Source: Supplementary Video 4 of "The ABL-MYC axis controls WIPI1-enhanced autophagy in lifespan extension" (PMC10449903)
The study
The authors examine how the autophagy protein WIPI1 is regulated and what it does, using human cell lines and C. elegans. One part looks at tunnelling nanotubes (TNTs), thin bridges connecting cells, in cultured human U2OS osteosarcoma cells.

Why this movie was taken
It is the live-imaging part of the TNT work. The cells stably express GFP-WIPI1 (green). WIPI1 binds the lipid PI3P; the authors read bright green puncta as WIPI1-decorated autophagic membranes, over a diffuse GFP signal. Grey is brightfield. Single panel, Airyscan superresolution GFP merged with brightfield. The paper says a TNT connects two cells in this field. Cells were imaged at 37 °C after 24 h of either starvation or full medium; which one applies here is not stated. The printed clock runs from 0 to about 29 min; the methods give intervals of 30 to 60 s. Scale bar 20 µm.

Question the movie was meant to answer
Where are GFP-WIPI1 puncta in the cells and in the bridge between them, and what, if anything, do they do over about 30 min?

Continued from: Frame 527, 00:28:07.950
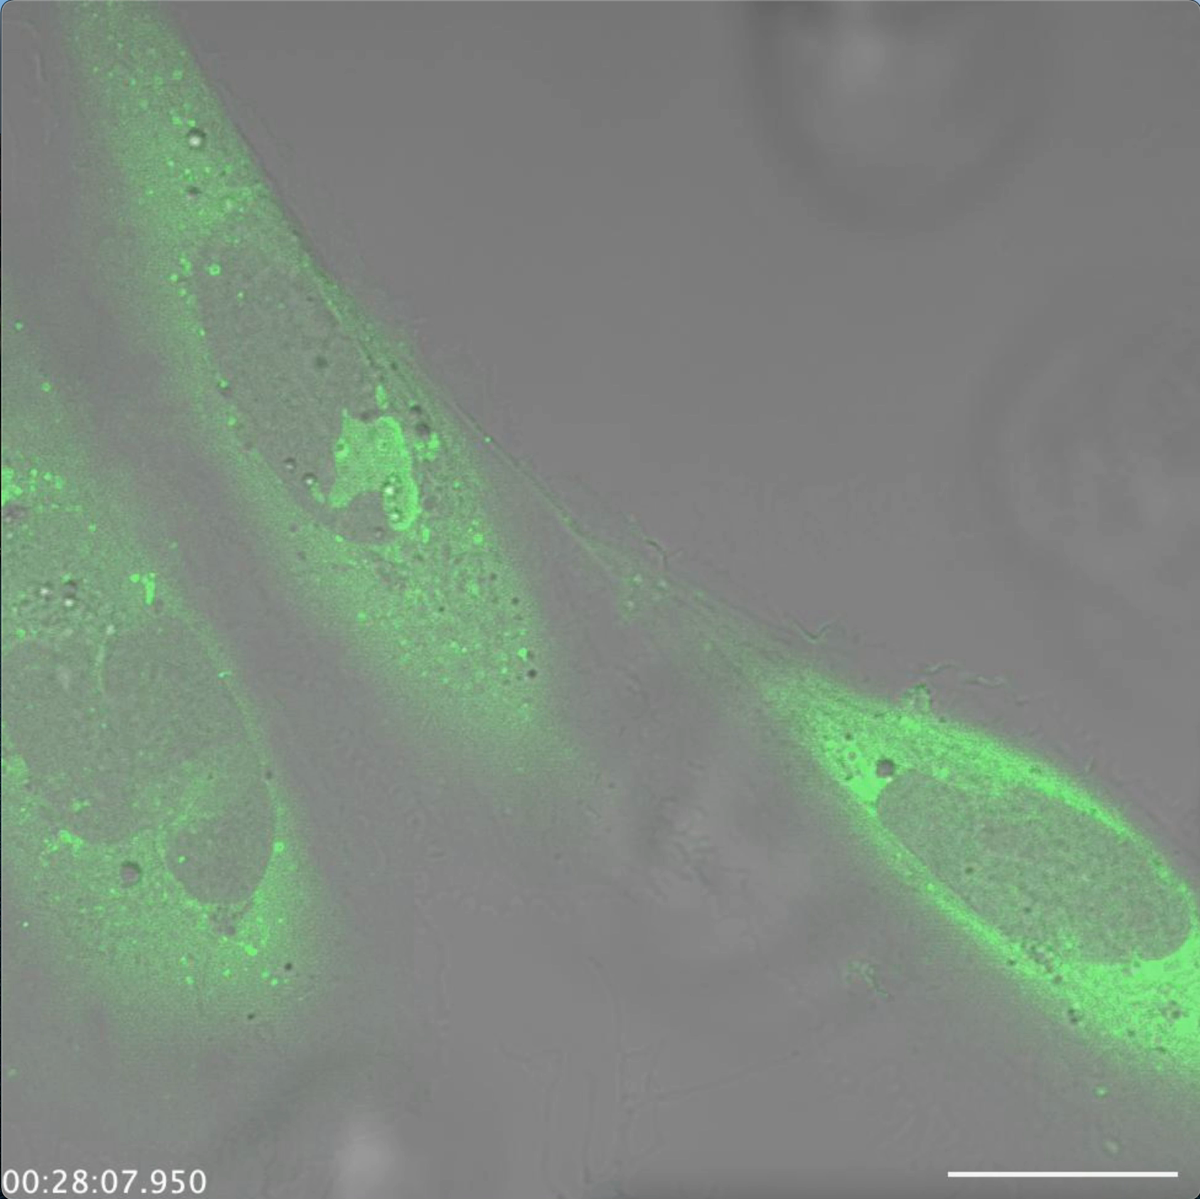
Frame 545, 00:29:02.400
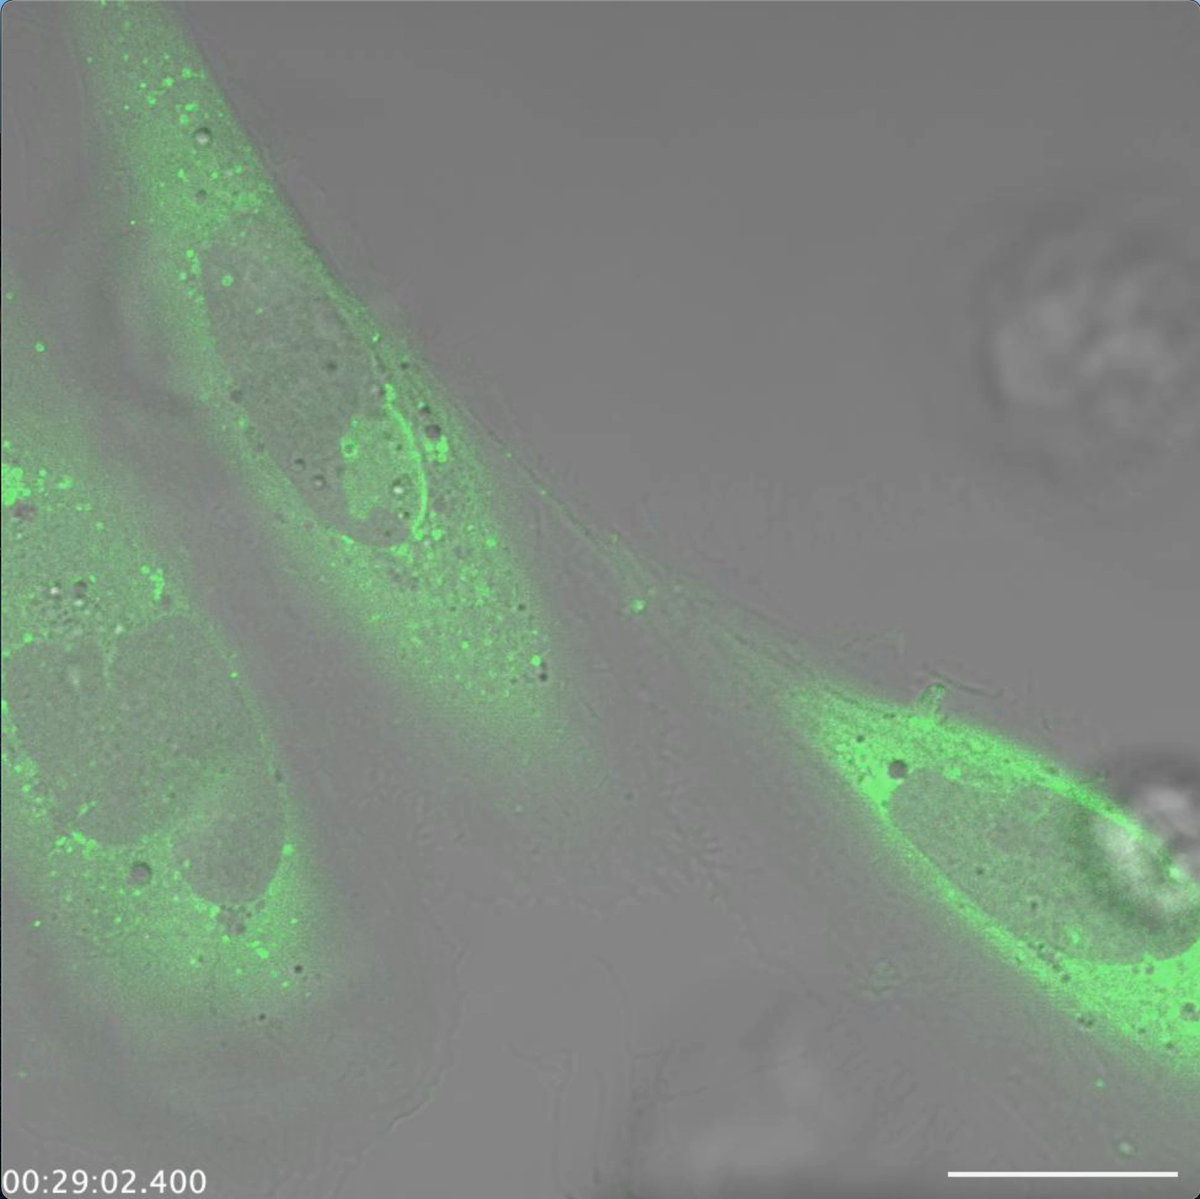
WIPI1 in the upper cell no longer fills the broad sheet: within a minute most of it dims to about cytosol level, leaving a bright arc about 12 µm long on the nuclear margin and a small ring inside the patch. The arc lies where the sheet's edge was already brightest. The lower-left cell showed the reverse, an arc that became a body. WIPI1 may have come off most of the membrane. Equally, a membrane lining a nuclear indentation may first have been cut face-on, then edge-on with cytoplasm beside it. Thin fibres near the strand lose contrast in the same interval, so a changed optical slice is plausible.

The WIPI1 punctum on the strand's upper-flank stretch advances another 2 µm toward the right-hand cell, making about 7 µm in 5.4 min. A second WIPI1 spot near the fan brightens strongly but moves less than 0.5 µm, fitting a parked vesicle gaining WIPI1 or coming into focus. Over 29 min, then, WIPI1-positive structures on the bridge both creep toward the right-hand cell at 1-3 µm/min and stall. None is followed all the way from one cell body into the other.

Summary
WIPI1 cycles between the cytosol and PI3P-bearing membranes, so each GFP-WIPI1 punctum or ring probably marks membrane where VPS34 has made PI3P. This could be a forming autophagosome or an endosome. At 0 min the two left-hand cells hold many perinuclear puncta and small rings. The right-hand cell holds them too: its bright cytosolic WIPI1 hides them here, but the same recording at lower gain (Supplementary Video 5) shows a cluster of rings at its tapered end throughout. Small WIPI1 puncta on the thin bridge move toward the right-hand cell at about 1 to 3 µm/min, some then stopping. By 6 to 8 min, membranes in the left-hand cells are somewhat larger, hardly fewer, and aligned along the nuclear envelope. In the lower-left cell a thin arc at 9:04 becomes a large WIPI1 body by 9:59, dim by 15:25. A hollow ring is clear in the upper cell from 19:03 to about 22 min. A larger body forms there at 23:35 to 24:30, spreads by 28:07, and leaves a bright arc by 29:02.

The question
The movie answers most of this. Puncta and rings are mostly perinuclear and change within minutes. WIPI1 puncta also sit on the bridge, and they move: about 8 µm in the first 2:43 and, if it is the same granule, 13 µm by 6:21; about 4 µm from 8:10 to 10:53; 4 to 5 µm from 17:14 to 20:52; and about 7 µm from 23:35 to 29:02. All go toward the right-hand cell after drift is removed, and the overall bias is larger than shuffled frame order gives. Puncta also rest: one granule stays parked from 10:53 to 15:25, and others lose or gain WIPI1 while nearly still. Delivery is not shown. The authors' longest track ends at the right-hand cell's margin at 13:36, but it jumps off a granule that stays behind, to a place where a punctum already sat. Single slices a minute apart leave identities uncertain, and neither an open-ended bridge nor the autophagic identity of the puncta is established.

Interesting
First, the puncta creep one way, toward the base of the process extended by the right-hand cell. The speed fits actin retrograde flow in protrusions (1 to 5 µm/min, PMC2518865) and exceeds the roughly 0.5 µm/min reported for acidic vesicles in TNTs of carcinoma cells (PMC5400557). I am fairly sure of the direction; the mechanism is a guess. Faster imaging with an actin marker, and blebbistatin or cytochalasin, would test it.

Second, large WIPI1 accumulations arise within about a minute beside the nucleus in both left-hand cells, and at lower gain an intense arc also lines the right-hand nucleus at the start. An arc turns into a body in one cell and a sheet into an arc in another, which suggests one WIPI1-coated membrane cap seen edge-on or face-on. I am confident of the signal, but unsure whether WIPI1 docks or membrane moves into focus. Fast z-stacks with lamin, ER and LC3 markers, a PI3P-binding-dead WIPI1 and VPS34 inhibition would test it.

Third, cytoplasmic WIPI1 pockets and notches come and go in the nuclei of all three cells. These suggest soft, reversibly indented envelopes, perhaps deformed by the cytoskeleton. I am moderately sure; lamin imaging in 3D with actin, microtubule or myosin inhibitors would help.

